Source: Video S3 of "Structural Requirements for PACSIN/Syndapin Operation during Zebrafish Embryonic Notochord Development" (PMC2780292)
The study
The authors examine PACSIN/Syndapin, a membrane-binding protein linked to endocytosis and actin. They solve the structure of its membrane-binding domain and use an antisense morpholino to block production of Pacsin3 in zebrafish embryos.

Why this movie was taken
It continues the recording of the embryo in Video S2, so that the forming notochord can be followed for longer; Video S1 is the control-morpholino counterpart. The live embryo was injected at the one-cell stage with 7.5 ng pacsin3 morpholino and 100 pg mRNA for mcRFP, a membrane-tethered red fluorescent protein that outlines cells (shown in grey). Single panel: one confocal optical section through the forming notochord at the dorsal midline, with adjacent tissue on either side; 20x objective. 31 frames, 1 min apart, 30 min in all, from the one-somite stage (about 10.5 h after fertilization). No clock or scale bar is printed, and the direction of anterior is not stated.

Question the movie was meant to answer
How do the shape, arrangement and position of cells in and beside the forming notochord behave over this period in an embryo lacking Pacsin3?

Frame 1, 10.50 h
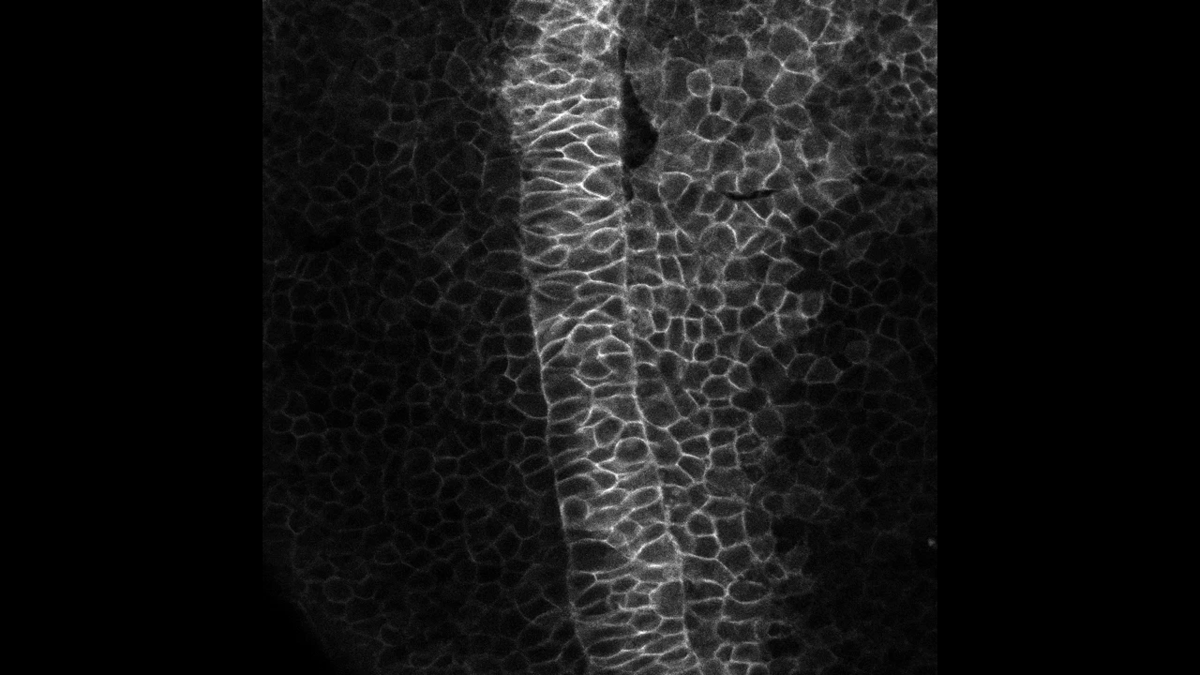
The chordamesoderm, the rod of dorsal midline cells that will become the notochord, is already a distinct tissue in this Pacsin3-depleted embryo. Straight, continuous boundaries separate it from the flanking, presumably paraxial, mesoderm, where mcRFP outlines rounder, polygonal cells.

In normal zebrafish embryos, these axial cells elongate across the midline and wedge between one another. This mediolateral intercalation, part of convergent extension, narrows and lengthens the rod until its cells lie stacked like coins. It requires polarized protrusions, cortical actomyosin and continual remodelling of cell contacts. Pacsin3 could contribute by bending membrane and linking endocytosis to actin, so the experiment asks whether cells lacking it can still shape, align and rearrange themselves.

Here, many axial cells are stretched across the rod and tapered, especially toward one end, so some mediolateral polarity has been established. Order is incomplete, however: the rod is still roughly two to four cells wide, and rounded or obliquely oriented cells interrupt the array farther along. This could be a normal early stage or impaired intercalation; one frame cannot tell. A dark cleft beside the rod is probably a fluid- or matrix-filled space between tissues. The uneven mcRFP signal probably reflects unequal mRNA inheritance or imaging depth, rather than cell identity.

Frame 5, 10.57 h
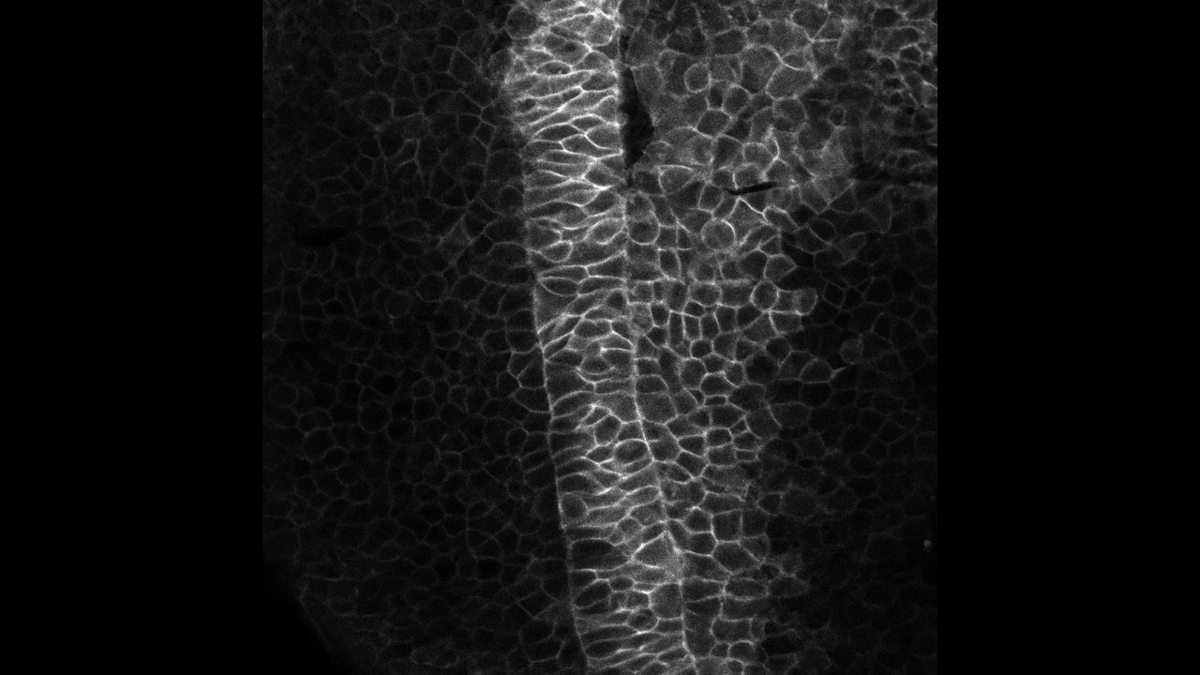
The axial cells are adjusting their shapes while almost all neighbours stay together. The rod narrows by no more than about 2% in these four minutes, at the limit of what can be measured, so convergence may be under way but cannot yet be claimed. Beside the cleft, a broad, blunt axial cell at the rod's edge slims within the first few minutes and stays a narrow wedge. Cortical contraction or squeezing between neighbours could do this, but a small focal shift would also reduce its profile. Farther along, the rounded and oblique cells persist.

The flanking mesoderm is also active: the cleft narrows slightly as tissue presses toward the rod, and two cells become rounder, one touching the rod and one more lateral, possibly preparing to divide. A transverse slit in this tissue remains open and may be an early somite furrow, as expected at this stage.

Pacsin3-depleted cells can therefore still change shape and hold a sharp tissue boundary. Four minutes is too short to judge intercalation.

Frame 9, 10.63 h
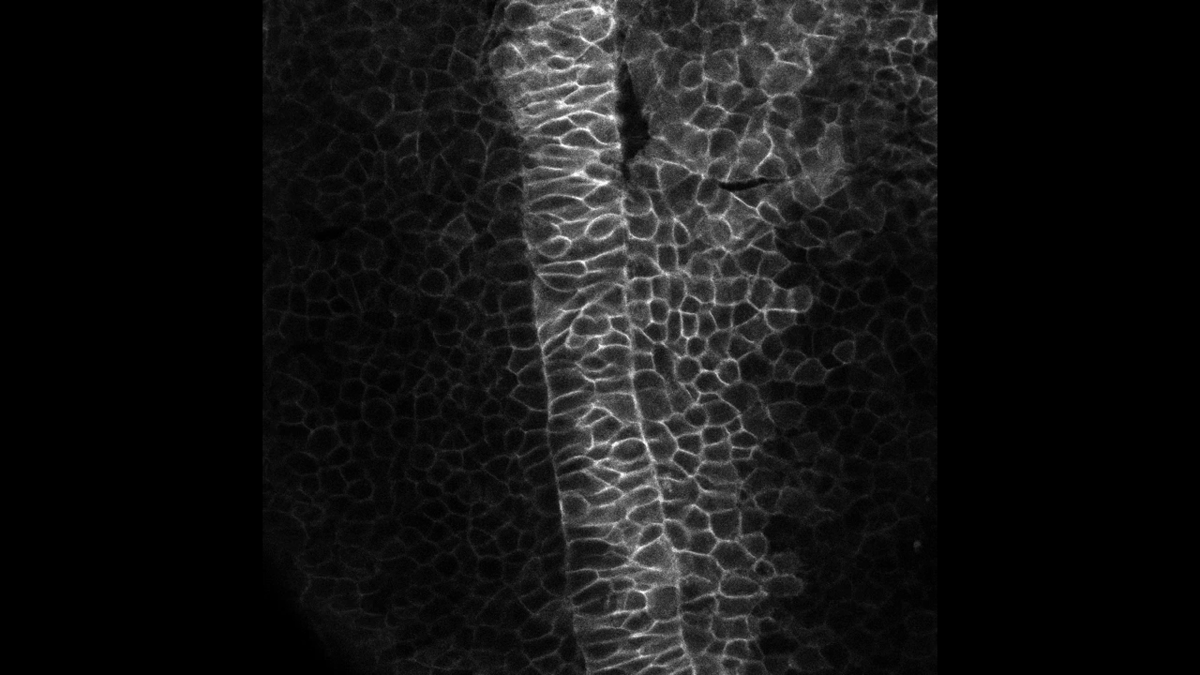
The axial rod is slowly converging without visible exchange of places. Averaged over several levels, it is now about 3% narrower than at 10.50 h and its cells have spread apart along the axis by a similar fraction; both straight boundaries hold. Most cells stay elongated across the midline, and cell edges lie slightly more transversely. The lens-shaped cell at the rod's edge, just beyond the cleft, gains a clearer oval outline but does not become less elongated. A small group in the oblique region takes on rounder, lobed outlines, so local shape change accompanies the overall trend. Rounder profiles also appear at the rod's end near the cleft, though a focal shift could bring another cell layer into view.

The flanking mesoderm approaches the rod from both sides. Its lateral rounded cell stays circular for about three minutes; then, within a minute, its place is taken by a smaller, dimmer circle against the same wall, with a faint partition beside it. An oblique division would look like this, as would a cell sinking out of the plane. The transverse slit persists and lengthens slightly toward the rod, consistent with a somite furrow.

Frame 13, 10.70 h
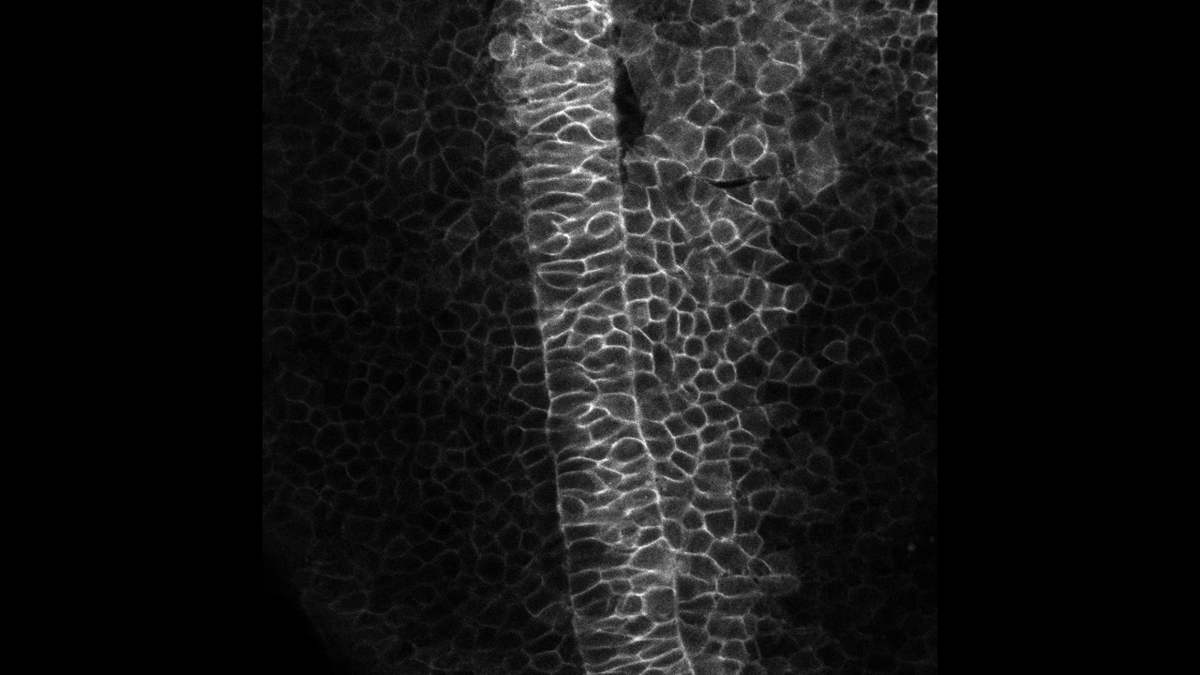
The flanking mesoderm is converging on the rod from both sides as cells beside the slit round up. Next to the slit, one cell changes from an indistinct outline to a near-perfect circle within about two minutes and stays round. Across the slit, the smaller circle that replaced the earlier rounded cell sharpens and remains; it is probably that cell or a daughter rather than a newly rounding one. A third circular profile appears more abruptly beside the rod's opposite edge, near the cleft end. Mitotic rounding, with rising cortical tension and loosened neighbour contacts, is a likely cause for the first cell; cells shifting between layers could also expose round profiles.

The slit and nearby lateral cells edge toward the rod, and the opposite flank moves in by a similar amount, so this is genuine medial convergence.

Within the rod, the oval edge cell persists and the lobed cells become flatter and more angular. Two elongated cells meeting end to end have roughly doubled the length of their shared contact since 10.50 h. The rod is now about 6% narrower than at the start. Depleted axial cells thus remodel contacts while the tissue converges, although most neighbours are unchanged.

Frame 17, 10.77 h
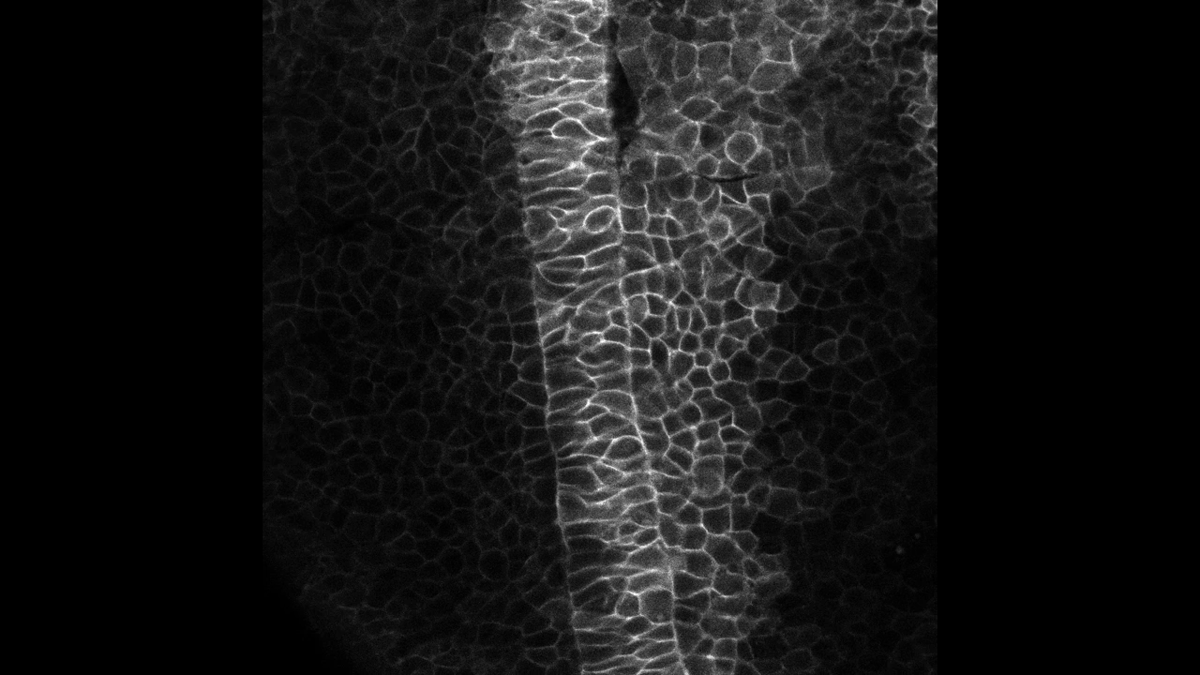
The mesoderm keeps converging on the rod from both sides, and the rod itself keeps narrowing, to about 92% of its 10.50 h width. Its cells have also spread apart along the axis by some 5%, so convergence outside the notochord is matched by slow convergent extension within it. The rod drifts little compared with the flanks, so simple rotation of the embryo does not explain the approach. The slit thins to a fine arc, with rounded cells closely facing each other across it. If it is a somite furrow, border cells are probably drawing together there, although a tilted gap would also look thinner after a small focal shift.

The two round cells flanking the slit diverge. One remains a crisp circle, which favours mitotic rounding, with no furrow yet. The other becomes smaller and gains a hazy rim, without a visible division. Farther along, the wall between two boxy mesodermal cells disappears and a hazy, filled profile takes its place; a cell is probably pushing into this plane from another layer.

Within the rod, the oval edge cell and most of its neighbours persist. Pacsin3-depleted axial cells stay elongated and well bounded, and any exchange of places is gradual.

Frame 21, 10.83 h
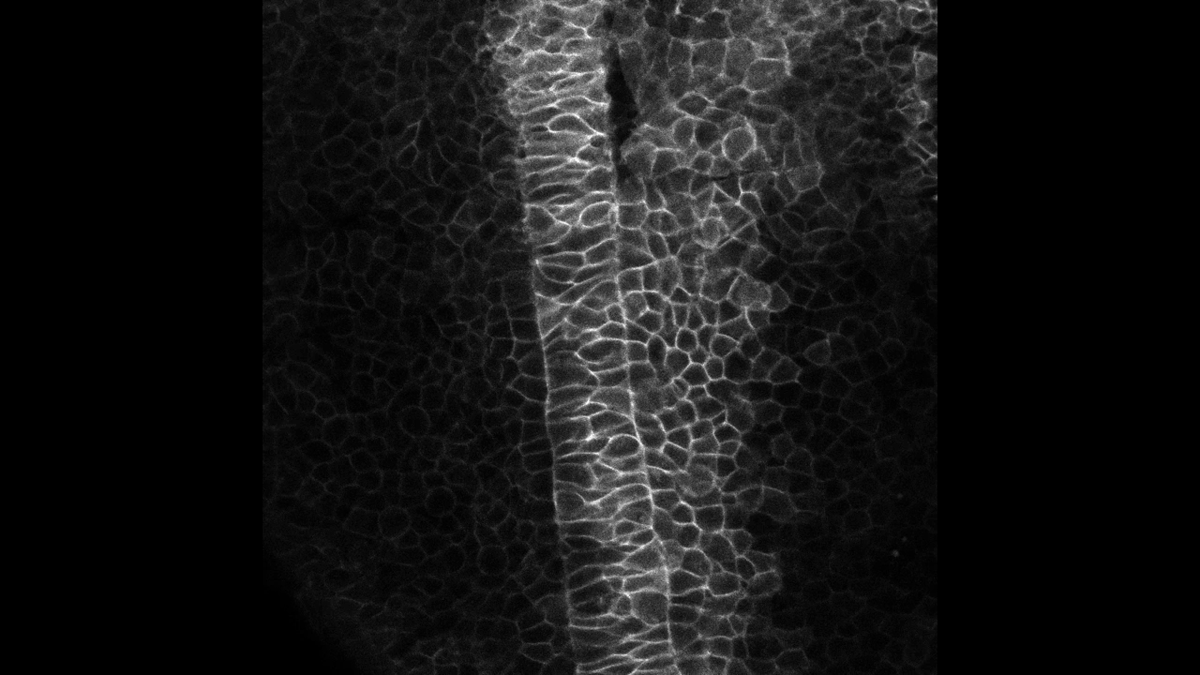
The mesoderm beside the rod is drawing its transverse slit into a tight cell-cell interface. The arc shortens and thins minute by minute to a small remnant, while a faint line continues from it laterally and toward the rod. If this is a somite furrow, cells on both sides are probably coming into apposition, though a focal change could also hide the gap. Meanwhile the cleft's dark tip creeps along the rod-mesoderm boundary toward the slit's level, suggesting local separation of the two tissues.

The large round cell beside the slit becomes slightly oval in the last minute, without a furrow; mitotic cells commonly elongate in this way as they begin to divide. Its smaller, hazier counterpart is still in view. Farther along, the hazy profile lodged where two boxy cells had met becomes rounder and presses their outlines outward.

Both flanks still move medially, and the rod is now about 10% narrower than at 10.50 h. The oval edge cell becomes slightly more drawn out across the axis and another axial cell sharpens into a lens. Pacsin3-depleted cells thus still reshape mediolaterally as the rod converges, with most neighbours retained.

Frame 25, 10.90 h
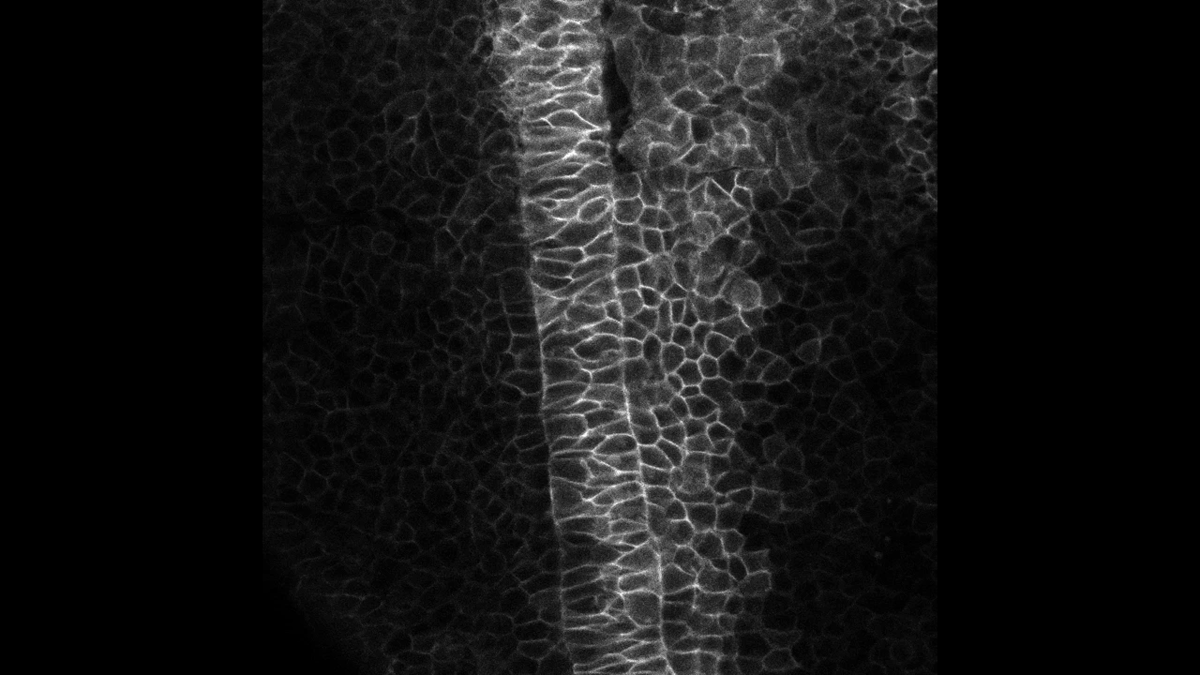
The mesoderm is consolidating a transverse boundary, making a somite furrow the best reading of the slit. A continuous line now runs from the lateral mesoderm to the foot of the cleft, which flares along it, and the cells beyond it present flat faces. The boundary is thus probably extending medially as tissues separate, rather than simply closing. Pacsin3 depletion has not prevented this.

Beside the furrow, the large round cell, oval a minute earlier, is replaced within one minute by two profiles inside its former outline: a smaller circle and a wedge, separated by a partition across the long axis. Division, probably oblique to the plane, is the likeliest reading, although one section cannot exclude a neighbour rising beside a sinking cell. Both profiles persist while the circle becomes hazy and lobed. Farther along, the hazy, filled profile between the boxy cells completes its rounding.

Within the rod, several axial cells stretch further across the axis: the oval edge cell slims slightly, and a domed one farther along becomes a lens. The rod is about 11% narrower than at 10.50 h and has lengthened by 7-8%. Both flanks still advance relative to the rod, so its small sideways drift accounts for only part of their movement.

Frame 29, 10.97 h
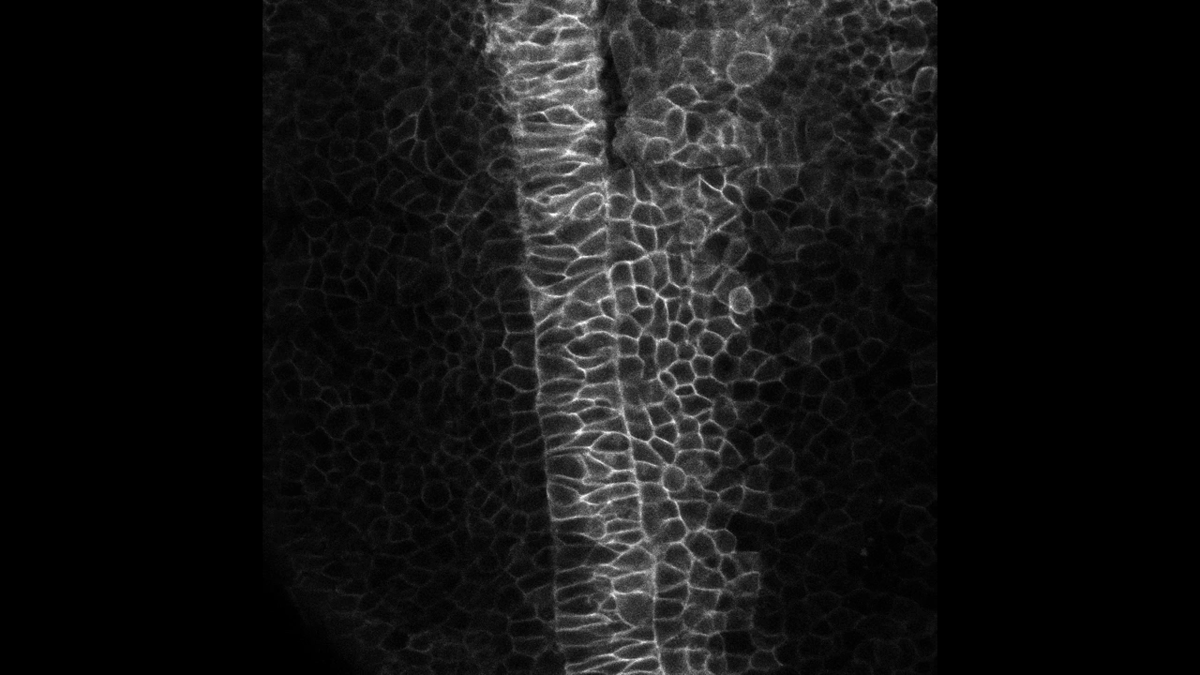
The rod keeps converging while the mesoderm beside it settles after a probable division. Averaged along its length, the rod loses about another 2% of its width, making it roughly 12% narrower than at 10.50 h. Both flanks continue to close on it, although the whole rod is also drifting sideways faster now, so absolute movements overstate the approach. The established furrow keeps its fine slit, while mesoderm bulges toward the rod and narrows the cleft.

Where the large round cell had stood beside the furrow, cell profiles now face each other across a bright wall perpendicular to the furrow. This persistence supports division over a passing focal change. Another round profile, the hazy one farther along, becomes a smaller, crisp circle within a minute and then holds, and a boxy cell near it turns oval; neither shows a cleavage furrow.

About one rod-width from the furrow, blocky cells still share an oblique, continuous interface that runs outward from the rod edge. It shows no gap and no clear change, so it is not good evidence for the next segment boundary.

In the rod, the oval edge cell plumps again, so its slimming was reversible. Most neighbours persist, so exchanges of place must be slow.

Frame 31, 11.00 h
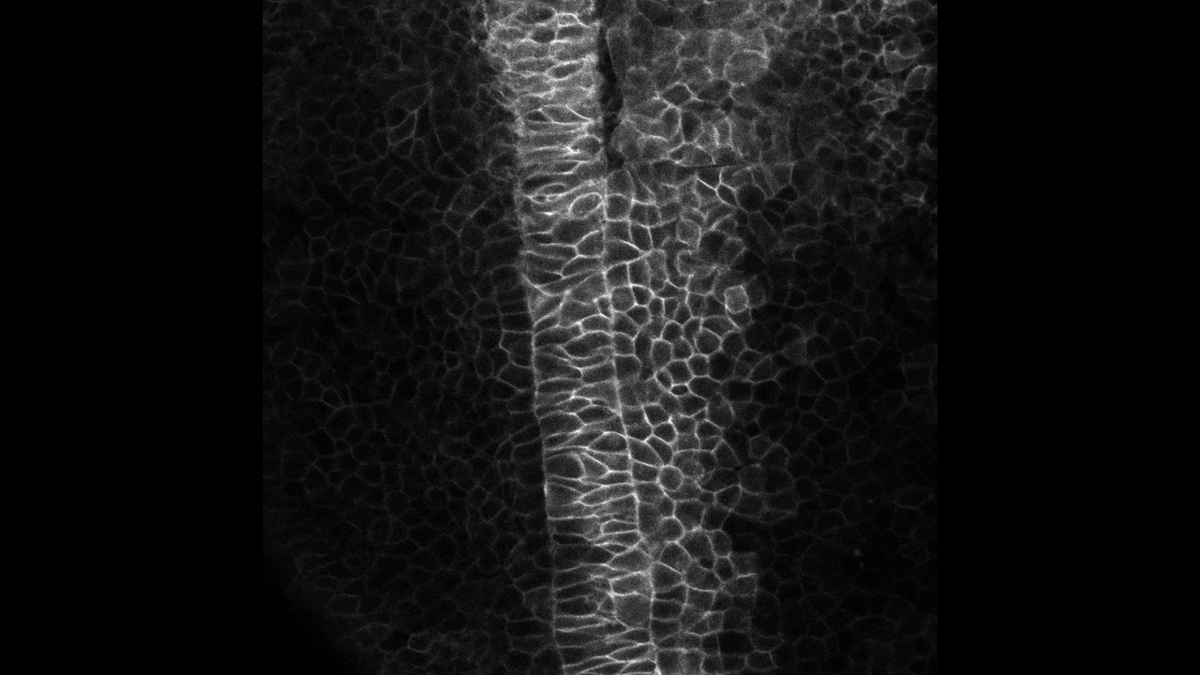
Two rounded mesodermal cells beyond the furrow are losing their circular outlines. Both are still round at the first minute, then turn angular in the second, with no cleavage furrow. Neighbours may be pressing on them as cortical tension falls, but many outlines change in that same minute, including those at the cleft end of the rod, so a small focal shift is equally plausible. Mitotic rounding is therefore less secure for these cells. The round cell beside the rod farther along stays circular.

The established furrow remains a straight, fine slit that is now easier to follow laterally, so the segment boundary is holding. The bright wall where the large round cell had been also persists. The oblique interface about one rod-width away still opens no gap beside its tapering cell, which favours ordinary cell packing over a second furrow.

In the rod, a lens-shaped cell beside the cleft flattens while the oval edge cell persists. The width does not change measurably in two minutes, too short a time to detect convergence at the pace seen so far. The rod ends 8-17% narrower than at 10.50 h, depending on level, and Pacsin3-depleted cells in many places still lie two abreast.

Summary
In zebrafish, chordamesoderm cells elongate across the midline and wedge between one another, narrowing and lengthening the future notochord. At 10.50 h this Pacsin3-depleted rod already had sharp boundaries and many mediolaterally elongated cells, but rounded and oblique cells interrupted the array.

From 10.50 to 11.00 h the rod narrows steadily, by about 12% on average (8–17% at different levels), while its cells spread apart along the axis by about 9%. Cell edges also become slightly more transverse. Slow convergent extension is therefore under way. Individual cells slim and plump reversibly, and contacts change length, but most neighbours stay together in this section.

Mesoderm approaches the rod from both sides at similar rates. On one side its slit thins (10.70–10.83 h) and becomes part of a continuous transverse interface (10.90 h), probably a somite furrow. Several mesodermal cells round up. One beside the furrow becomes oval at 10.83 h and is then partitioned into two profiles, a probable division.

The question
Depleted axial cells keep a coherent rod with sharp borders, elongate mediolaterally, and become a little more aligned as the rod narrows and lengthens (compare 10.50, 10.77 and 11.00 h). Order remains incomplete: the rod is still about two cells wide in many places, with rounded or blocky cells among the elongated ones at 11.00 h. Flanking cells stay mostly polygonal, converge on the midline and form a probable segment boundary.

In the control recording (Video S1), which ends at about the stage where this movie starts, the rod loses roughly a quarter to a third of its width in the first 30 min, and by its end many cells span the whole rod. This embryo lost about 16% in the first 30 min of Video S2 and 12% here. That fits slowed, incomplete intercalation, in line with the published report that notochord cells in *pacsin3* morphants fail to intercalate or form a single column (PMC9285741). The authors class this embryo as a mild morphant, so residual Pacsin3 may support the movement that remains. The stages of this movie and the control do not match, there is one embryo of each, and one optical section cannot exclude changes in depth.

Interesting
1. Axial cells fluctuate while the rod converges. A contact between two cells meeting end to end roughly doubles in length by 10.70 h, then partly shortens; the oval edge cell slims slightly by 10.90 h, then plumps. Pulsed actomyosin could ratchet contacts, with Pacsin3 perhaps affecting how well each change is retained. The fluctuation is moderately certain, the mechanism a guess. Test: image myosin and membrane in 3D in controls, morphants and rescued embryos.

2. The mesoderm's slit becomes a long, fine interface by 10.90 h. Furrow maturation is likely, though focus could contribute. Mesoderm may segment independently of Pacsin3. Test: image z-stacks with fibronectin and *mespb* markers on both flanks, with an independent *pacsin3* mutant.

3. Three circular mesodermal profiles each shrink abruptly, within about a minute (near 10.63, 10.85 and 10.92 h). For the second, the partition across an oval cell and the lasting wall favour division; the others could be oblique division or movement between layers. Test: add a histone reporter, image in depth, and compare rounding duration and division rate with controls.

